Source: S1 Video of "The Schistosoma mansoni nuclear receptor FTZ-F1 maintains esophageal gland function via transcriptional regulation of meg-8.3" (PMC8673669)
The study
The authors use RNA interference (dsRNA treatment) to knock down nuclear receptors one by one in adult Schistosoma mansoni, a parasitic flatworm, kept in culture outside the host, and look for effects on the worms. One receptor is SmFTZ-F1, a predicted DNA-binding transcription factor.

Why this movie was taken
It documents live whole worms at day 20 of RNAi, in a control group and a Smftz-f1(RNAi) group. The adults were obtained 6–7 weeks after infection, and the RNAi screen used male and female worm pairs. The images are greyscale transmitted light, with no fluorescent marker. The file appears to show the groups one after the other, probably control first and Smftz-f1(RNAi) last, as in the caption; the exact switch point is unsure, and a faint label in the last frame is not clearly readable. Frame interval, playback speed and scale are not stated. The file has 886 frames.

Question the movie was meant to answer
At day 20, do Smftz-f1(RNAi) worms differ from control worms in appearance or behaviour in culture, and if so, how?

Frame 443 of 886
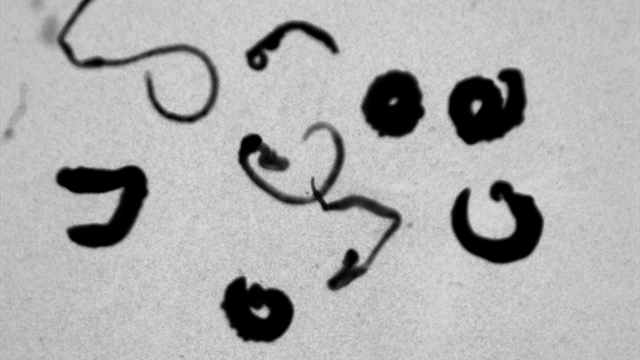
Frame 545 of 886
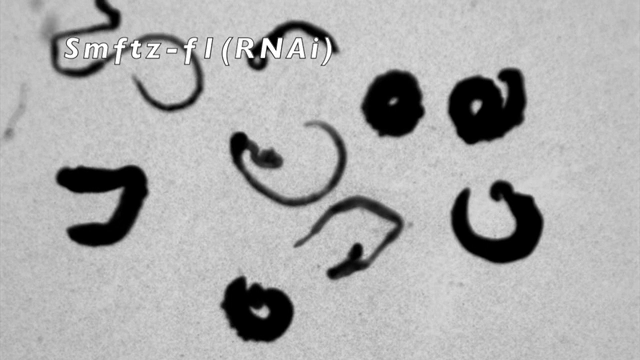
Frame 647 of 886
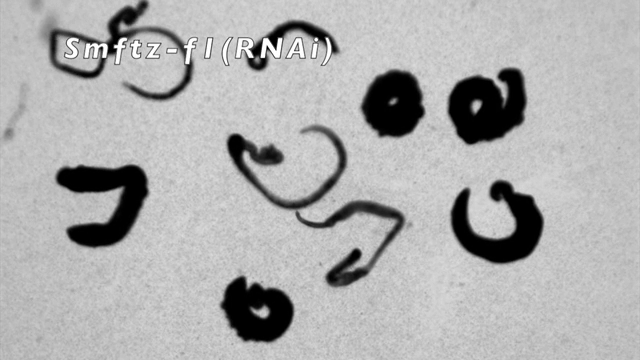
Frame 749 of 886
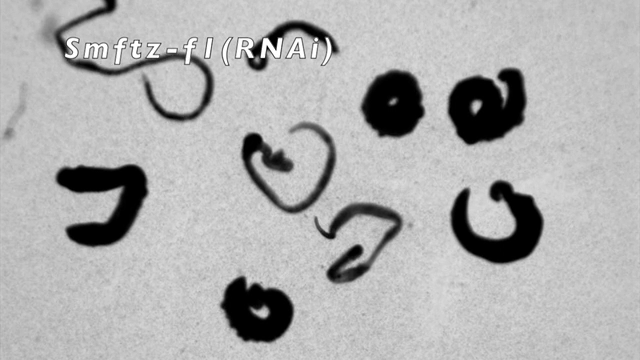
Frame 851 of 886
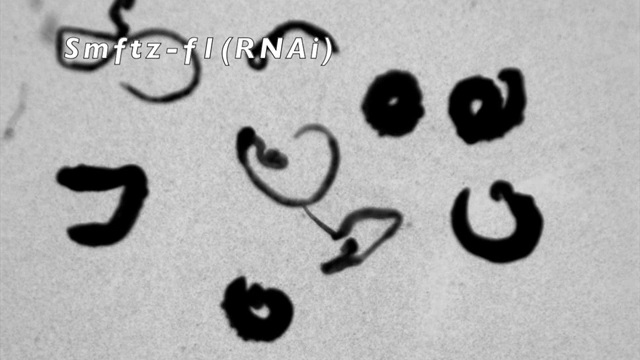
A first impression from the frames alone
Thick presumed males are locked while most slender presumed females still bend. The five thick worms keep nearly the same ring or hook outlines throughout, while three slender worms in the same dish repeatedly bend and relax. This argues against uniformly toxic medium. It suggests either that males depend more on SmFTZ-F1, that knockdown is stronger in them, or that they decline sooner. Sex is inferred from body shape, and the sample is one dish.

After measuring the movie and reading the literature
Knockdown males go nearly still; most females bend
In one filmed dish, twenty days after one gene was silenced, four of five thick (presumably male) blood flukes showed no measurable movement and the fifth only twitched, while three of four slender (presumably female) ones kept bending; the authors already state the male half, and the cause is untested.

What would settle this, movement and knockdown scored by sex in replicate dishes, cannot be done from one movie, and no figure in the paper shows it. What follows is about nine worms in one dish, sexed by shape.

At day 20 of Smftz-f1 knockdown, four of five thick worms, presumably males, show no movement above recording noise. Three of four slender worms, presumably females, bend and relax throughout. Over 20 file frames, slender outlines change by 19-81% of body area and the still thick worms by 1% or less. Edge displacement, which does not penalise thick bodies, gives 1.1-2.9 px against 0.10-0.15 px, and the order survives three thresholds and three time lags. The neighbouring slender worms keep moving when not in contact. There is no meaningful drift and no repeated frame, and control worms move by 3.3-5.0 px (about 1 px for a partly visible one).

Two worms break the pattern. The U-shaped thick worm flexes one arm by about 0.5-1.6 px in slow pulses. The short slender worm does not move. With the U worm counted as moving, 3 of 4 against 1 of 5 could easily be chance (one-sided p = 0.17, my arithmetic); counted as still, p = 0.05. The dish suggests a staggered decline with males ahead, but that is inference.

The source paper already makes the main point: by day 20 movement was "virtually nonexistent in male worms", citing this video, after both sexes unpaired and detached by day 9. The passages I read do not say that females keep moving, and the figure legend says worms stop altogether. Stills at day 20, and at day 14 with a second dsRNA, show curled thick worms near open slender ones, so posture probably repeats; motion is not shown. I opened every figure; none compares movement or knockdown by sex, and the protein blot and RNA sequencing used males.

The cause is untested. The most concrete rival is technical: calmodulin dsRNA once lowered its transcript by 89% in males but 26% in females, and only males contracted abnormally. Delivery differed, so this is precedent, not proof. Males also die first with several compounds, though not all, so moving females do not rule out toxic medium; the controls and two dsRNAs do that better. Nor is stillness death: silencing some RNAs lowers motility without lowering ATP.

The observation stands with two exceptions. Greater male need, deeper male knockdown and general male fragility cannot be separated. Since the authors state the male result, little is new beyond the measurements.

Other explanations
Causes can combine, so the figures do not sum to 1.
1. Deeper knockdown in males (about 35% as a major contributor). For: PMC4438872, mixed electroporated worms had 89% suppression in males but 26% in females, and calmodulin-RNAi contraction appeared in males only; PMC10276032 suggests that sex may affect RNAi efficiency. Against: other delivery and gene; no sex-resolved Smftz-f1 level found in the figures. Untested.
2. Greater male dependence on SmFTZ-F1 at equal knockdown (about 15%). For: transcript in both sexes, male stain looks strong but is not quantitative. Untested.
3. General male fragility to stress (about 30% as contributor). For: PMC3762175, several compounds kill males before females; against: it cites artesunate as the reverse. Untested.
4. Chance in one small dish: not excluded by the counts alone (p = 0.05-0.17); less likely given the authors' statement.
5. Thick or curled bodies merely show less movement (about 10%). Against: edge displacement still at least 7-fold lower for the four still worms (about 3-fold lower for U) at lag 20, and control worms bend freely.
6. Slender worms moved passively by flow or contact (<5%). Against: bodies change shape, movement persists without contact, adjacent worms stay still.
7. Drift, repeated frames: excluded.
8. Uniformly toxic medium: weakened, not excluded; sexes can differ in sensitivity, so moving females do not rule it out. Control worms and two dsRNAs are better evidence.

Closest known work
Nearest: PMC8673669 (source, opened): same movie, already states that D20 movement is virtually absent in males. Left as new: per-worm measurements, the one twitching thick worm, the one still slender worm, and an explicit note that 3 of 4 slender worms still bend. No new mechanism.
PMC4438872 (opened): calmodulin RNAi in adult S. mansoni; contraction in males only, with 89% against 26% knockdown. Same: male-only muscular phenotype after adult RNAi; differs: gene, electroporation, contraction waves rather than coiling and stillness.
PMC10276032 (opened): sex-dependent off-target transcript effects of control dsRNAs; no motility effect over 22 days.
PMC7329083 (opened): LSD1 knockdown causes unpairing, low motility, weak attachment of male oral suckers; no motility comparison by sex in the passages read.
PMC3762175 (opened): compounds killing males but not females; cites the reverse for artesunate.
PMC10191282 (opened): lncRNA silencing lowers motility without matching ATP loss, so stillness is not proof of death.
PMC4982595 (opened): perhexiline damages both sexes; no help on this question.

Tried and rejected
Drift and repeated frames. Bias against thick bodies: edge displacement used as well. Dependence on threshold or lag: ordering unchanged over nine settings. Contact dragging between two slender worms: both move when separated. U-worm motion coupled to the top-left slender worm: correlation only -0.28. A first registration run failed on a software argument and was redone. One nuclear-receptor search returned only the source for schistosome FTZ-F1.

